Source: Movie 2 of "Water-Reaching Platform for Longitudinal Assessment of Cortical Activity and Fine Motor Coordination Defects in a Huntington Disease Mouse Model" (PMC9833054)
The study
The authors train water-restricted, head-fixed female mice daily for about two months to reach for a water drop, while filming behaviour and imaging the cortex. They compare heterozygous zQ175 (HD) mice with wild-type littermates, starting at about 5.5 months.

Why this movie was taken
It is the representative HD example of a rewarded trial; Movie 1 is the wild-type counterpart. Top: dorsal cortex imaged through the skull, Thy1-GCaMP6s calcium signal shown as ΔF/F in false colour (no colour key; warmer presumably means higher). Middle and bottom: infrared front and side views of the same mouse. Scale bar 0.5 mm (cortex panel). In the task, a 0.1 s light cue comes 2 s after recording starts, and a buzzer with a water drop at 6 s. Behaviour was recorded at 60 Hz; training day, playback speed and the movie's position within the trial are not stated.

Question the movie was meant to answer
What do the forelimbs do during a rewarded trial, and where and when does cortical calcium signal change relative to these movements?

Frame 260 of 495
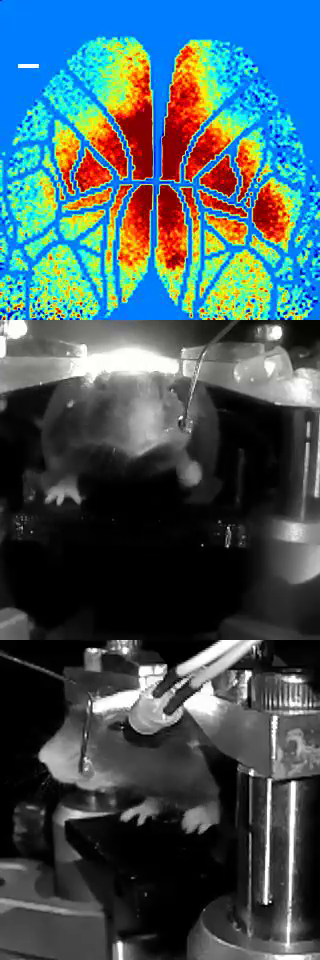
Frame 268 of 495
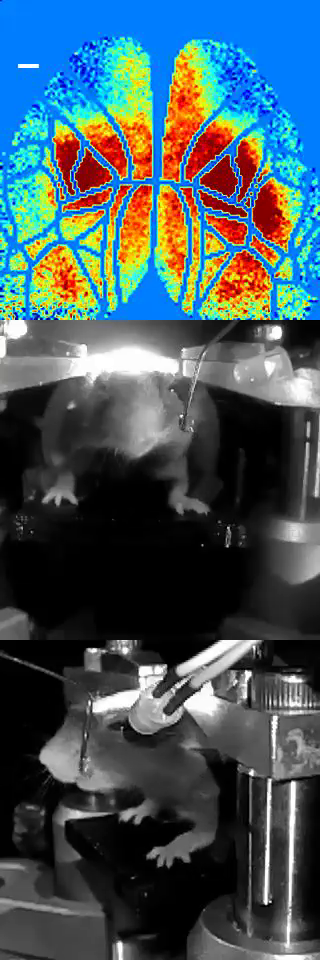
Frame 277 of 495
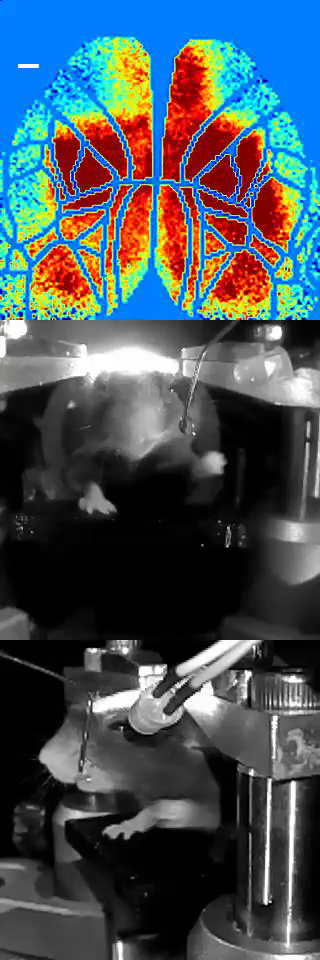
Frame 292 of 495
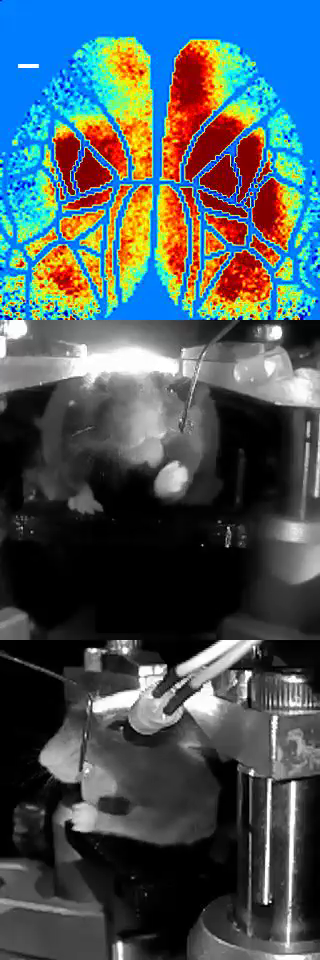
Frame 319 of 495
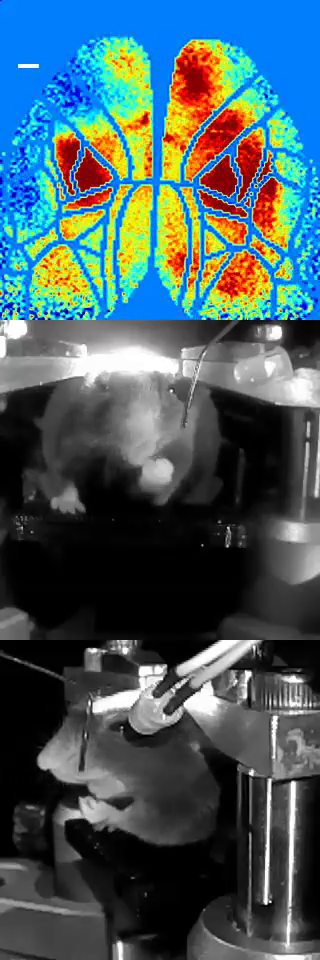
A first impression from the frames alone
Five reaching strokes are needed to clear one drop, and the later ones repeat at about the lick period. Seen: the spout-side paw makes repeated upward strokes that close and retract toward the mouth. Water stays on the spout until the last stroke. Later strokes are about 8 frames apart, a rounded oral structure appears between them, and licking continues at a similar period. Earlier notes put the wild-type example at one clearing stroke. Inference: either a shared brainstem oromanual rhythm paces paw and tongue, or a failed grasp is repeated only after a lick has sampled the paw. Poor grasp correction would fit an HD fine-motor deficit, but one trial cannot show this.

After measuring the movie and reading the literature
Mouse repeats its reach before grabbing the drop
In one trial captioned as a Huntington-model mouse, the paw made five quick strokes before it took the water drop; visible mouth or tongue movements fell inside only two of the four gaps between strokes, so this trial does not show the tongue pacing the paw.

What cannot be tested comes first. Whether paw strokes lock to the tongue, or whether HD mice need more strokes, requires many trials; there is one HD and one WT movie. Everything below describes one trial.

After the drop appears at frame 241, the mouse repositions its paws, then lifts the spout-side paw. A low preliminary lift at 277 is followed by five upward strokes peaking at 283, 288, 295, 304 and 309 (frames in 8, 9, 13, 16). Each closes and returns toward the mouth. After four of five, water is still on the spout; the fifth carries it away at 311-312. Whether earlier strokes touched or took part of the drop is not resolved. The wild-type movie clears its drop in one stroke.

The rhythm claim is weaker than it looked. Both movies contain a duplicated frame every hundred frames, one inside a key interval. After removing duplicates, intervals are 5.7, 4.8, 7.3, 7.4 and 5.2 frames. Two of five match the later lick interval of 7.5 ± 0.8 frames (n=23). Against my reading, the first licks after the reach are only 6.0-6.2 frames apart, so the rates overlap, and two of the three strokes with a measurable phase agree (0.36 and 0.33). The third does not (0.05).

The mouth shows why the two seemed linked. A rounded lobe, tongue or lowered jaw, appears at 292-293 and 300-302, inside the two longer gaps. None separates the strokes at 283 and 288, and the next appears at 309 with the paw already rising. So 2 of 4 gaps contain a full protrusion. That counts against a strict rule that each reach waits for a lick, and a fixed-phase clock is not supported. Looser coupling, with a lick lengthening the gap, is possible, but a longer gap also gives a lick more time to appear.

The most economical account is repeated failed subreaches overlapping the start of normal licking. The source paper already reports the reaches: HD paw distance rose through 'multiple subreach attempts that eventually led to successful task execution', with a looping path in Fig. 3C and greater distance on day 45. Normal head-fixed mice also repeat whole reaches when handling pasta, so repetition is not specific to disease.

Two side points. The paper measures paw path to 1.1 s after reward, while this trial clears at about 1.15 s if playback is 60 Hz. The paper says tongue protrusions were not evident; here a tongue-like structure reaches the paw at 316-317, during drinking. Figures and extended data about cortex, trial categories and gross movement were not opened.

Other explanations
1. A shared oromanual rhythm (about 12%). For: intervals 7.3 and 7.4 match the lick median 7.5; the early licks at 6.0-6.2 are close to the 5.7 interval; strokes 295 and 304 share a phase of about 0.35. Against: intervals of 4.8 and 5.2 lie below the whole late-lick range (6.0-9.1); the stroke at 309 coincides with a lick (phase 0.05); strokes begin before visible protrusions.
2. Each re-reach requires a lick that samples the paw (about 4% in strict form). Against in 2 of 4 gaps: no protrusion between 283 and 288, and the paw is already rising when the lobe shows at 309. A hidden tongue movement inside the mouth cannot be excluded.
3. Grooming-like strokes (about 10%). For: the task was shaped from grooming, and the authors saw switching between grooming and reaching. Against: the hand opens laterally near the spout, one hand is used, and the strokes stop once water is obtained.
4. Rendering artefact (about 2%): duplicated frames exist but alter one interval by one frame and cannot create strokes.
An HD fine-motor deficit as the specific cause is untested here.

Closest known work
Nearest: PMC9833054 (source; opened at passages): same multiple subreaches in HD, without stroke count, intervals or lick timing. PMC5591288 (opened at passages): normal head-fixed mice eating pasta repeat whole release-reach movements until a useful position is achieved; no water drop, no HD, no lick phase in passages read. PMC9133411 (opened at passages): head-fixed reach, grasp and retrieve of agar; no lick timing found. PMC13435779 (opened at passages): a mouse water-reaching task, scores tongue contact and spilled water; no stroke-lick timing in passages read. PMC12136752 (abstract only): cortical forelimb-orofacial area for oromanual coordination. Galiñanes 2018, Becker 2020 and Whishaw 2018, cited by the source, were not opened. LEFT AS NEW: only the frame-by-frame stroke and lick timing of one trial.

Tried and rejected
The front-view blob-top tracker saturated at the ROI edge, and a reach-height tracker failed from about frame 286 because the body changed brightness, so stroke heights are not quoted. The side-view mouth ROI is crossed by the paw and was not used for lick phase. The automatic lick peak at 281 was rejected on inspection. A circular phase test was not run: only three strokes lie between genuine licks. Searches 22-30 and 35 (excluding figures and reads) found no paper on stroke-lick phase in water reaching; they match titles and abstracts only, so absence is weak evidence.

